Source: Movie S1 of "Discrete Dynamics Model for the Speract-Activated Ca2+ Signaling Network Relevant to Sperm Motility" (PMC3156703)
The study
The authors build a logical network model of the signalling pathway that speract, a peptide from the egg jelly, triggers in sperm of the sea urchin Strongylocentrotus purpuratus. They delete elements from the model and test some predictions by blocking the corresponding channels with drugs in live sperm.

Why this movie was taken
It tests the calcium-dependent potassium channel (CaKC), using its blocker iberiotoxin. Swimming sperm are loaded with the calcium dye Fluo-4; pseudo-colour gives relative fluorescence, from blue (minimum) to red (maximum). Speract is released from caged speract (CS, 10 nM) by a 200 ms UV flash; the time of the flash within the movie is not stated. Left panel: 10 nM CS alone. Right panel: 10 nM CS + 100 nM iberiotoxin. 40x objective, 30 frames per second, played five times slower than real time; the printed clock runs from 0.000 to 8.167 s. Each panel has a white scale bar, whose length is not given for this movie.

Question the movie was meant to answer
Does blocking CaKC affect the calcium signal of swimming sperm over time after speract release, and if so, how?

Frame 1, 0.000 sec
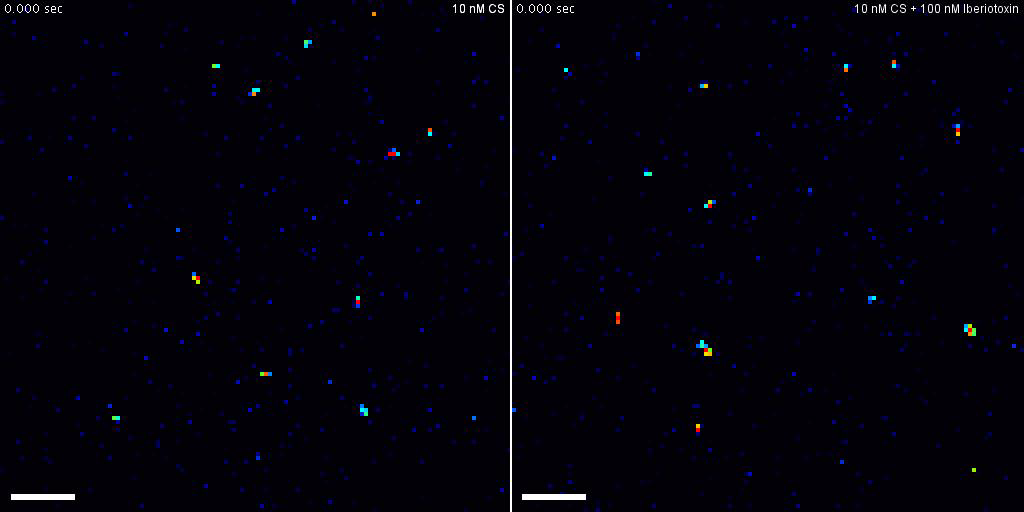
These are sea urchin sperm, cells that steer by coupling calcium in the flagellum to its bending. From other work, speract binds its flagellar receptor and raises cGMP, which opens potassium channels and hyperpolarizes the membrane. That primes voltage-gated calcium channels by relieving their inactivation and activates HCN channels; the depolarization that follows opens the calcium channels, and calcium enters in a train of pulses, each making the flagellum beat more asymmetrically and the cell turn. CaKC should act as feedback: calcium opens it, potassium leaves, and the membrane repolarizes, probably helping to end one pulse and ready the calcium channels for the next. Iberiotoxin tests whether that feedback shapes the calcium signal after speract release.

At the clock's start, both populations look alike: about a dozen scattered sperm per panel, each a compact Fluo-4 spot a few pixels across, probably mostly the dye-filled head, with no flagellum resolved. Brightness varies from cell to cell in both, with high-signal pixels in some sperm on each side, so the toxin has produced no obvious difference yet. This is probably resting calcium before the flash, but one frame cannot establish that, nor show swimming; dye loading and focal depth could also explain the variation.

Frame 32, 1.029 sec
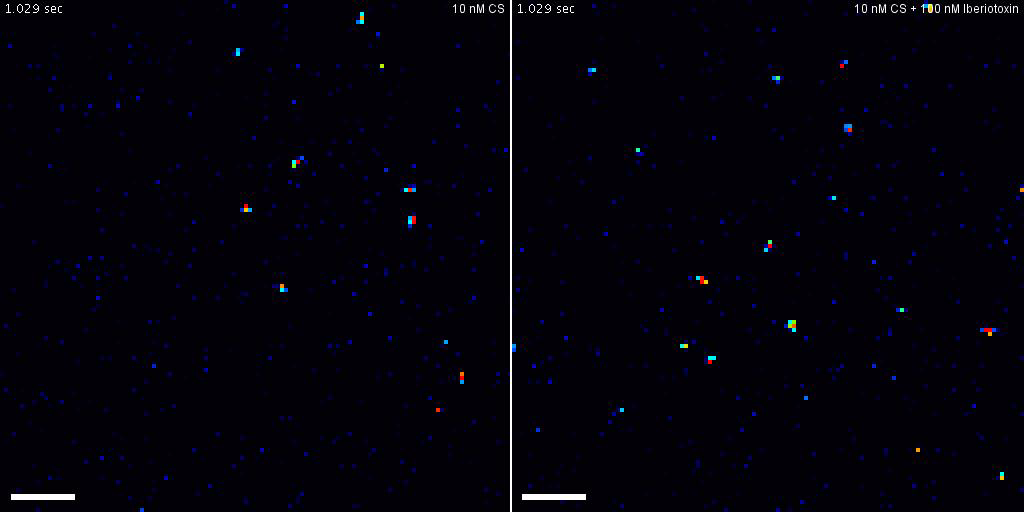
The sperm are swimming in closed loops, with no sign yet of a speract response in either population. A bright iberiotoxin-treated sperm near the edge of the field comes back to nearly the same place about every half second, on a circle roughly one scale bar wide. At least one control sperm also appears to loop, in about 0.7 s. Repeated circles of this kind imply a steady, moderately asymmetric flagellar beat. In other work, this is how sea urchin sperm swim beside a glass surface when unstimulated.

Fluo-4 signal flickers within individual spots but does not rise together across either population, and I can see no clear turn-and-straighten excursion. The flicker can come from focus or from a few moving pixels, so I would not read it as calcium pulses. Probably the flash has not yet fired or its effect has not developed. So far the blocker leaves circling intact, with no obvious change in baseline calcium, as expected if CaKC matters mainly once calcium has risen.

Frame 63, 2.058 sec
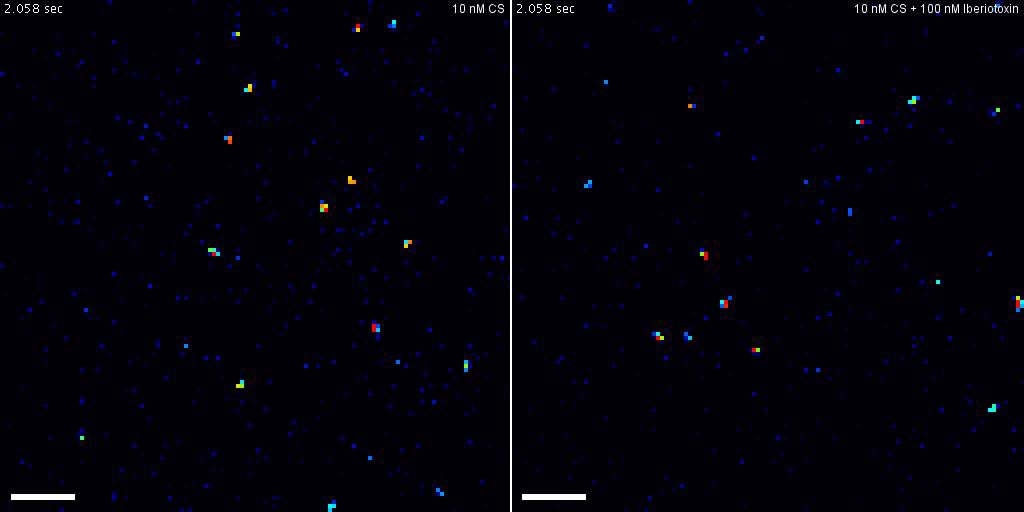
Sperm in both populations keep circling with no detectable speract response, so the flagella are still beating with a steady, moderate asymmetry. The treated sperm near the field edge makes nearly two more loops on the same circle, still at a little over half a second each. At least three control sperm now trace closed paths, each in about 0.7 s, strengthening the earlier reading from one cell. Another treated sperm takes about as long, so the quicker loop looks like cell-to-cell variation rather than a toxin effect.

The sperm I can follow all turn the same way, and their circle centres barely drift. In other work, this shared handedness comes from the chirality of the flagellar beat when sperm swim along a surface.

Fluo-4 still flickers from spot to spot without a sustained, shared rise. Probably the pathway has not yet been driven, so CaKC's role remains untested; circling alone evidently continues with iberiotoxin present.

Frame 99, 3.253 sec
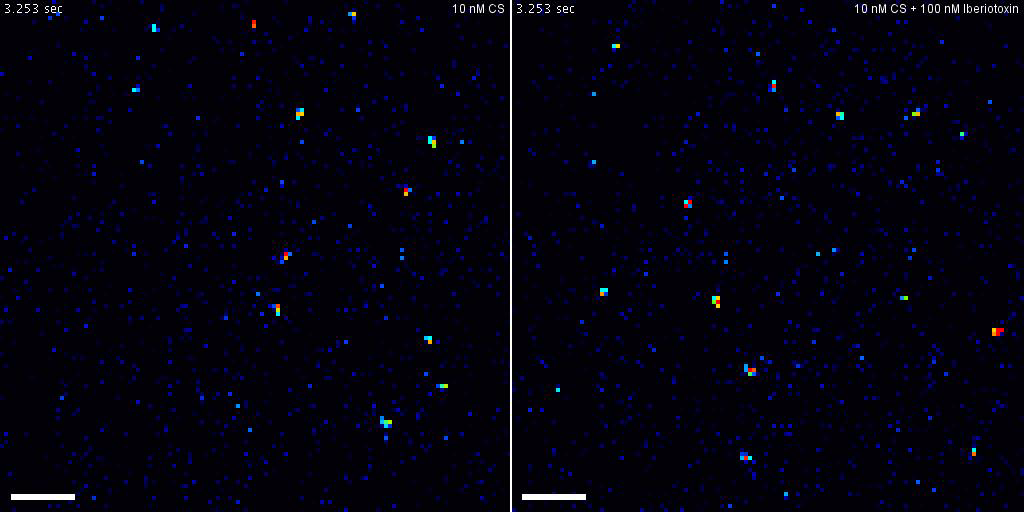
Speract has just been released: the uncaging flash floods both fields from about 3.02 to 3.22 s, saturating every part of the image, as a 200 ms UV pulse would. Until then nothing changes: sperm in both populations keep circling, and the cell-free medium stays dark. At 3.25 s a faint haze remains across the medium on both sides, so it is afterglow of the flash rather than calcium. The sperm themselves cannot be seen during the flash.

Just after it, the sperm spots are no brighter than their earlier flicker, in either condition, and no flagellum is lit. The treated sperm near the field edge is still on the same circle, with its loop of about 0.6 s, so its flagellum keeps its steady asymmetry.

With speract now free, cGMP-driven potassium efflux is probably already hyperpolarizing the flagellum, a step Fluo-4 cannot report. CaKC should engage only after calcium enters, so the lack of a difference at this point does not argue against its role.

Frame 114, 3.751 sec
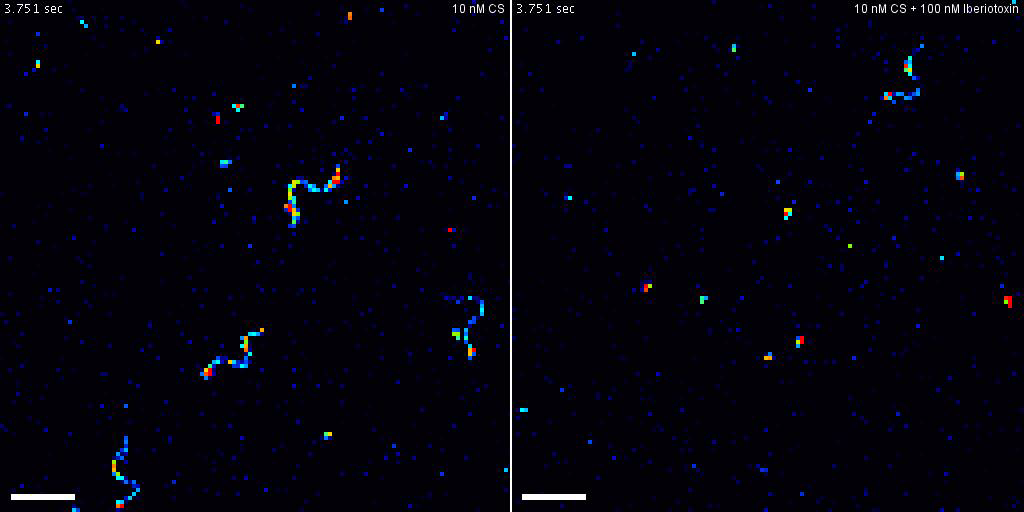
Speract signalling has now reached calcium entry, and the flagellum is where it shows. From about 3.52 s, 0.3 s after the flash ends, control sperm light up one after another along bent flagella that were previously undetectable, with four visible by 3.75 s. In treated cells only one flagellum appears, from 3.69 s. The delay probably covers cGMP production, hyperpolarization and the return toward depolarization that opens calcium channels.

In the first control responder, Fluo-4 rises along most of the flagellum within about 0.07 s, stays high at 3.65 s and is dimmer by 3.75 s, as one calcium pulse would be. This sperm changes shape while staying within about a body length, consistent with a sharp turn. A focus shift alone would hardly reveal several flagella in succession.

The treated sperm near the field edge still circles without a visible flagellum. The one treated responder starts within the spread of control onsets, so the first opening of calcium channels is not clearly delayed by iberiotoxin; so far the difference is in how many cells respond.

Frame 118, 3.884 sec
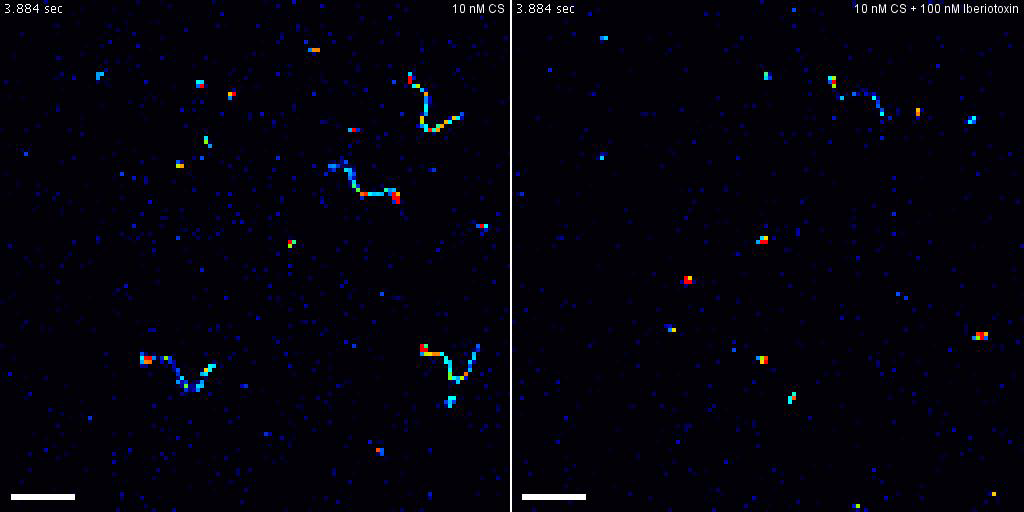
Calcium entry is still recruiting control sperm one at a time, while treated sperm lag behind. A fifth control flagellum appears faintly at 3.82 s and is bright along much of its length by 3.88 s. Such a fast rise argues for channels opening along the flagellum rather than slow diffusion from one end. An earlier responder swims out of the field as it dims, so four remain visible.

Calcium appears to be changing the beat. One control sperm swings its heading by well over 90° within 0.13 s as its flagellum takes on a deep, lopsided bend. Two others move forward on straighter paths with their flagella still lit, so some calcium signal outlasts the tightest bending.

The only responding treated sperm also swims forward, and its flagellum fades to broken patches by 3.88 s. Calcium can evidently decline with iberiotoxin present, probably through pumps, exchangers and channel inactivation, although defocus could contribute. This one cell gives no sign of a prolonged pulse; the clearer difference is still fewer responders.

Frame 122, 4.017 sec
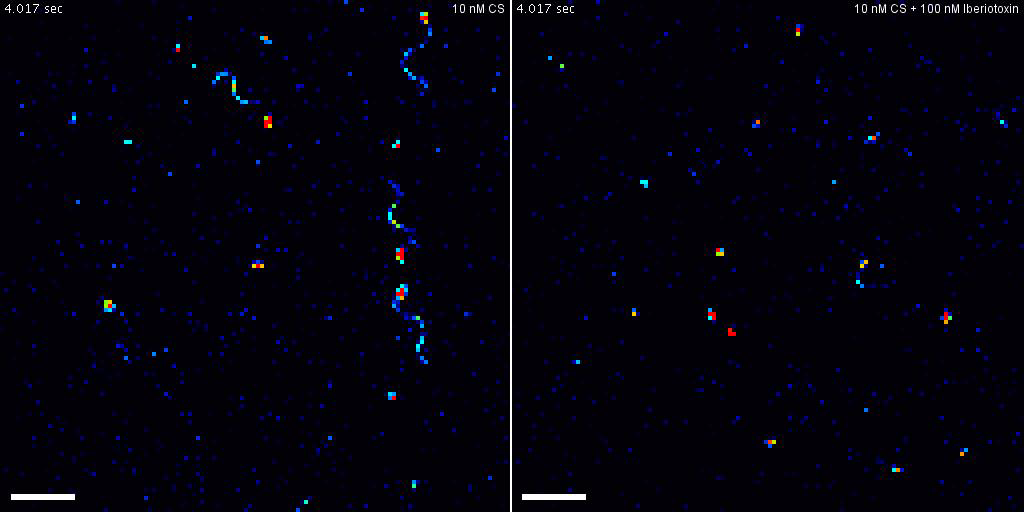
Control sperm are now moving from the turn into the run, as their flagellar calcium falls. Three of the four lit control cells open out their deep bends into shallower, more even waves. Each then advances about a scale bar in 0.13 s, a clear departure from circling. Fluo-4 thins along these flagella but is still detectable at 4.017 s, while the fourth cell's flagellum almost vanishes as it swims on. In other work, sperm turn as calcium rises and straighten during its decline; declining calcium probably relaxes the asymmetry of dynein-driven bending here too, although defocus may add to the dimming.

Calcium entry also continues to recruit control cells: a sixth flagellum, strongly curved, appears by 3.95 s and stays lit.

The first treated responder loses its flagellar signal by 3.95 s, so blocking CaKC has not prevented recovery in this cell. Another treated sperm shows a short lit arc only at 4.017 s, perhaps a late response. Treated sperm still respond less, with the edge cell circling as before.

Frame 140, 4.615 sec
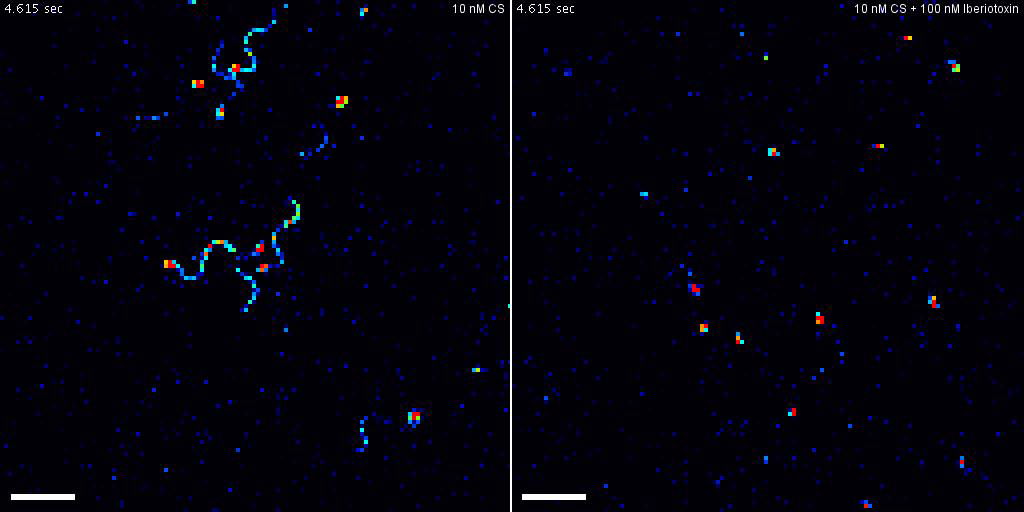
Control sperm pass through a lull and then a second burst of calcium entry, which treated sperm have not matched. Lit flagella almost vanish by 4.15 s; by 4.52 s several are lit again, and at 4.615 s at least five. The first control responder can be followed through the lull: its dark flagellum relights at about 4.45 s, with a deep bend by 4.52 s, some 0.93 s after its first pulse. A second cell, first lit at 3.65 s, probably relights at about 4.6 s, although it crosses two others on the way. So single sperm fire repeatedly, as expected if calcium channels recover from inactivation between pulses.

The control flagellum visible from 4.18 s onward keeps its strongest Fluo-4 signal distally as the cell curves, then dims.

In treated sperm, the late responder's flagellum is fully lit at 4.08 s, and two others appear at 4.18 and 4.38 s. Each fades within about 0.1–0.2 s, leaving none clear at 4.615 s. Calcium entry therefore survives CaKC block. Losing CaKC probably weakens repolarization and leaves fewer calcium channels ready to reopen.

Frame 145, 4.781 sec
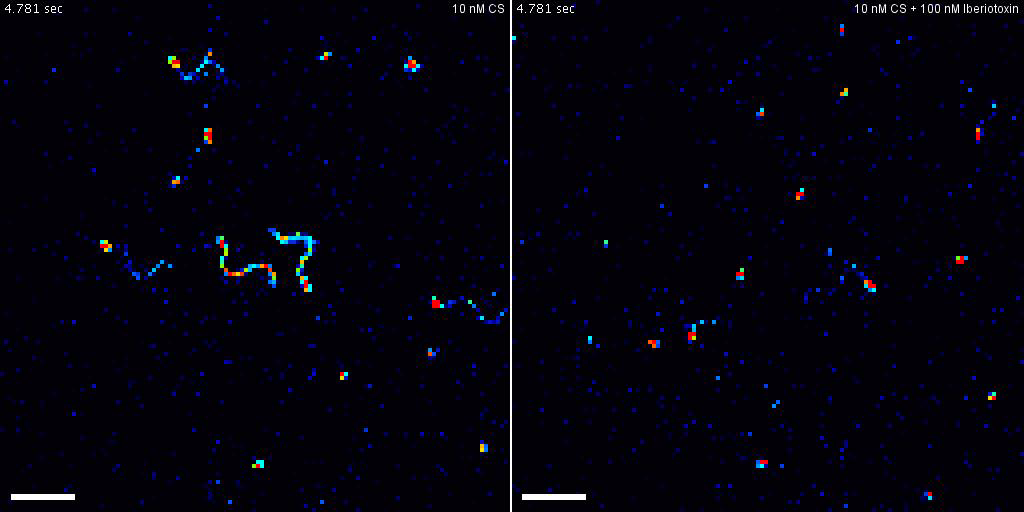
Control sperm show two phases of the calcium cycle side by side. Two neighbouring cells keep strong Fluo-4 signal along most of the flagellum throughout this 0.17 s, so calcium entry is outlasting its removal. Both turn while advancing little: one swings its heading by roughly 90° from 4.68 s on, ending with a sharply angled flagellum. A third cell runs about one scale bar on a shallower wave as its flagellum dims sharply, repeating the earlier turn-then-run pattern. Another cell enters the field with its flagellum already lit.

Treated sperm now join in, which qualifies my last note: their second burst is late and weaker rather than absent. Up to three flagella appear between about 4.65 and 4.75 s, mostly thin or broken, and the central one, clearest at 4.75 s, is already fading at 4.78 s. With CaKC blocked, other potassium channels can probably still reprime some calcium channels, but less effectively; dye loading or focus could also contribute to the dimness.

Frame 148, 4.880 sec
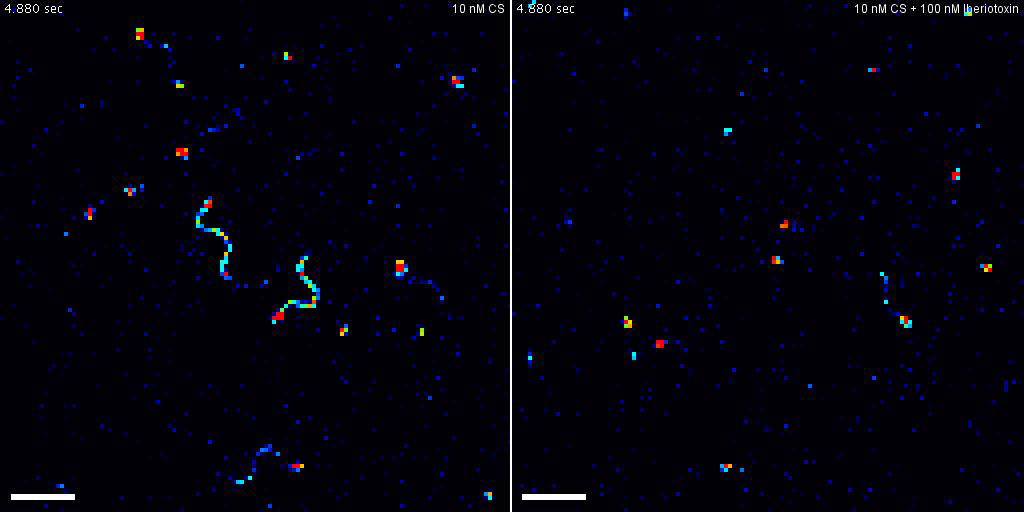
Two control sperm are now leaving their turns with flagellar calcium still high. Each opens its deep bends into a shallower, more even wave; in one, the sharp distal angle is gone by 4.85 s, as if the bend has travelled off the tip. Both then advance roughly half a scale bar, while Fluo-4 drops only slightly along the flagellum. Straightening can therefore begin early in the decline, supporting the idea that the beat follows calcium's rate of change as well as its level; other work links asymmetric beating to increases in the rate of calcium influx [PMC5484689].

Other control cells are at different stages: three flagella dim or disappear, while one at the far edge of the group lights from faint to a full wave within 0.1 s.

Among treated sperm, one short signal vanishes by 4.85 s. The central cell runs forward with a thin, broken signal still present at 4.88 s, so its decline is gradual. CaKC block has not prevented running, but entry remains sparse and dim.

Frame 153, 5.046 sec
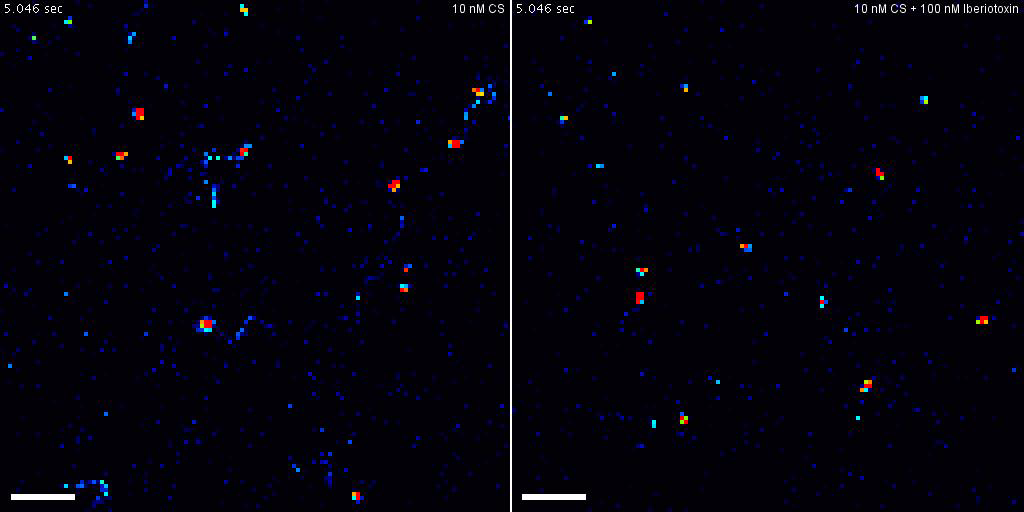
The second control burst is ending, as calcium removal overtakes entry. One strongly lit sperm shows the sequence: its flagellum is still bright and sharply angled at 4.95 s, opens into an even wave by 5.01 s and almost disappears at 5.046 s, while the cell runs about one scale bar on a nearly straight path. The long plateau and fast final drop suggest channels closing while pumps and exchangers clear calcium, although defocus could sharpen the drop.

Its neighbour dims from 4.98 s, then veers by roughly 90°. That turn lacks a visible new calcium rise, so it may mark asymmetric beating returning as the response wanes. A third control cell runs on and fades. Two others show weak, curved flagella from about 5.01 s, so recruitment has not stopped.

The treated central cell loses its thin flagellar signal by 4.91 s, and no other clear flagellum follows. Treated heads stay bright, so dye loss cannot explain this; sparse calcium entry remains likelier.

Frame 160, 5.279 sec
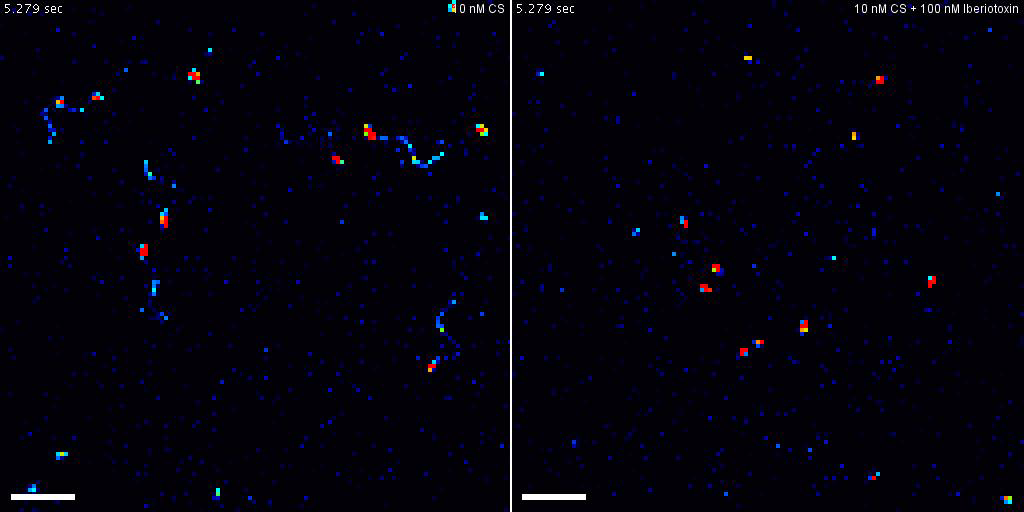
Control sperm have begun a third burst of calcium entry, so the weak flagella I noted at about 5.01 s were probably its first signs. A cell near the far side lights along most of its flagellum by 5.11 s, stays bright to about 5.21 s and swims on with Fluo-4 still visible. A second keeps its flagellum lit while swinging its heading by more than 90°. A third appears by 5.18 s, and two oncoming neighbours show new flagellar signal by 5.28 s. One of these two is the strongly lit sperm of the second burst: its flagellum went dark just after 5.05 s, and it relights about 0.7 s after its previous pulse began.

The bursts are spaced roughly 0.7–0.9 s apart, and this sperm fires in successive ones, which supports repeated repolarization and recovery of calcium channels within single cells.

Treated sperm show no clear flagellum throughout, while their bright heads keep moving along curved paths. CaKC block therefore seems to leave motility intact but make calcium pulses harder to repeat, probably through poorer repriming of the channels.

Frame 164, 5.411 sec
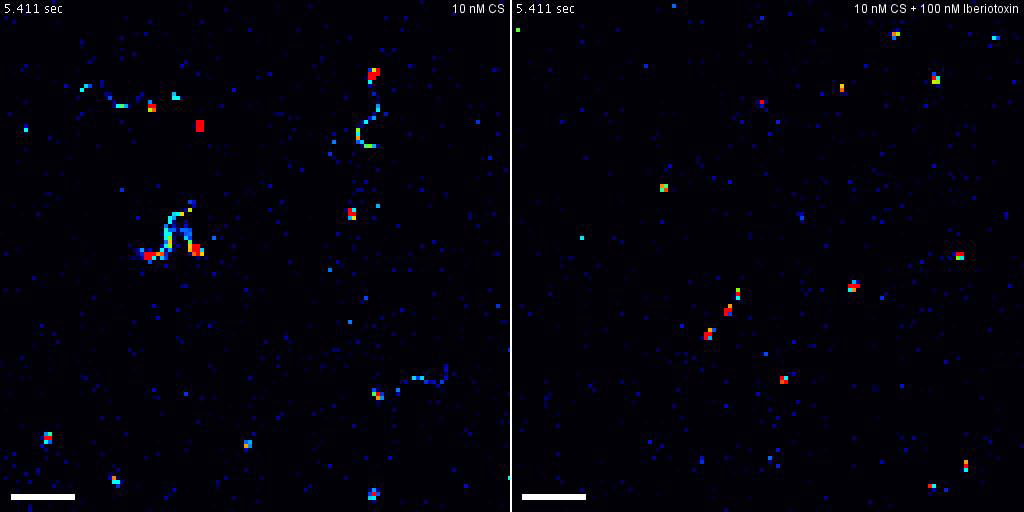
The third control burst is near its peak, with calcium entry outpacing removal in the strongest responders. In the two oncoming neighbours, Fluo-4 goes from patchy at 5.28 s to nearly continuous along the flagella by 5.31 s and stays high as they pass. Both then swing onto new headings, but their overlap hides how each bends and exaggerates brightness where they cross. They fire close together, probably by chance after receiving the same speract pulse.

A third sperm turns by roughly 90° with its flagellum lit. Its sharp bend stays nearly fixed in space as the head advances, so the bend is travelling toward the tip and the beat is carrying the turn out along the flagellum.

Elsewhere, two control cells advance nearly a scale bar as their flagella flatten and grow patchy, already in the run phase.

Treated heads keep moving, but none shows a clear lit flagellum, so this burst too goes unmatched under CaKC block.

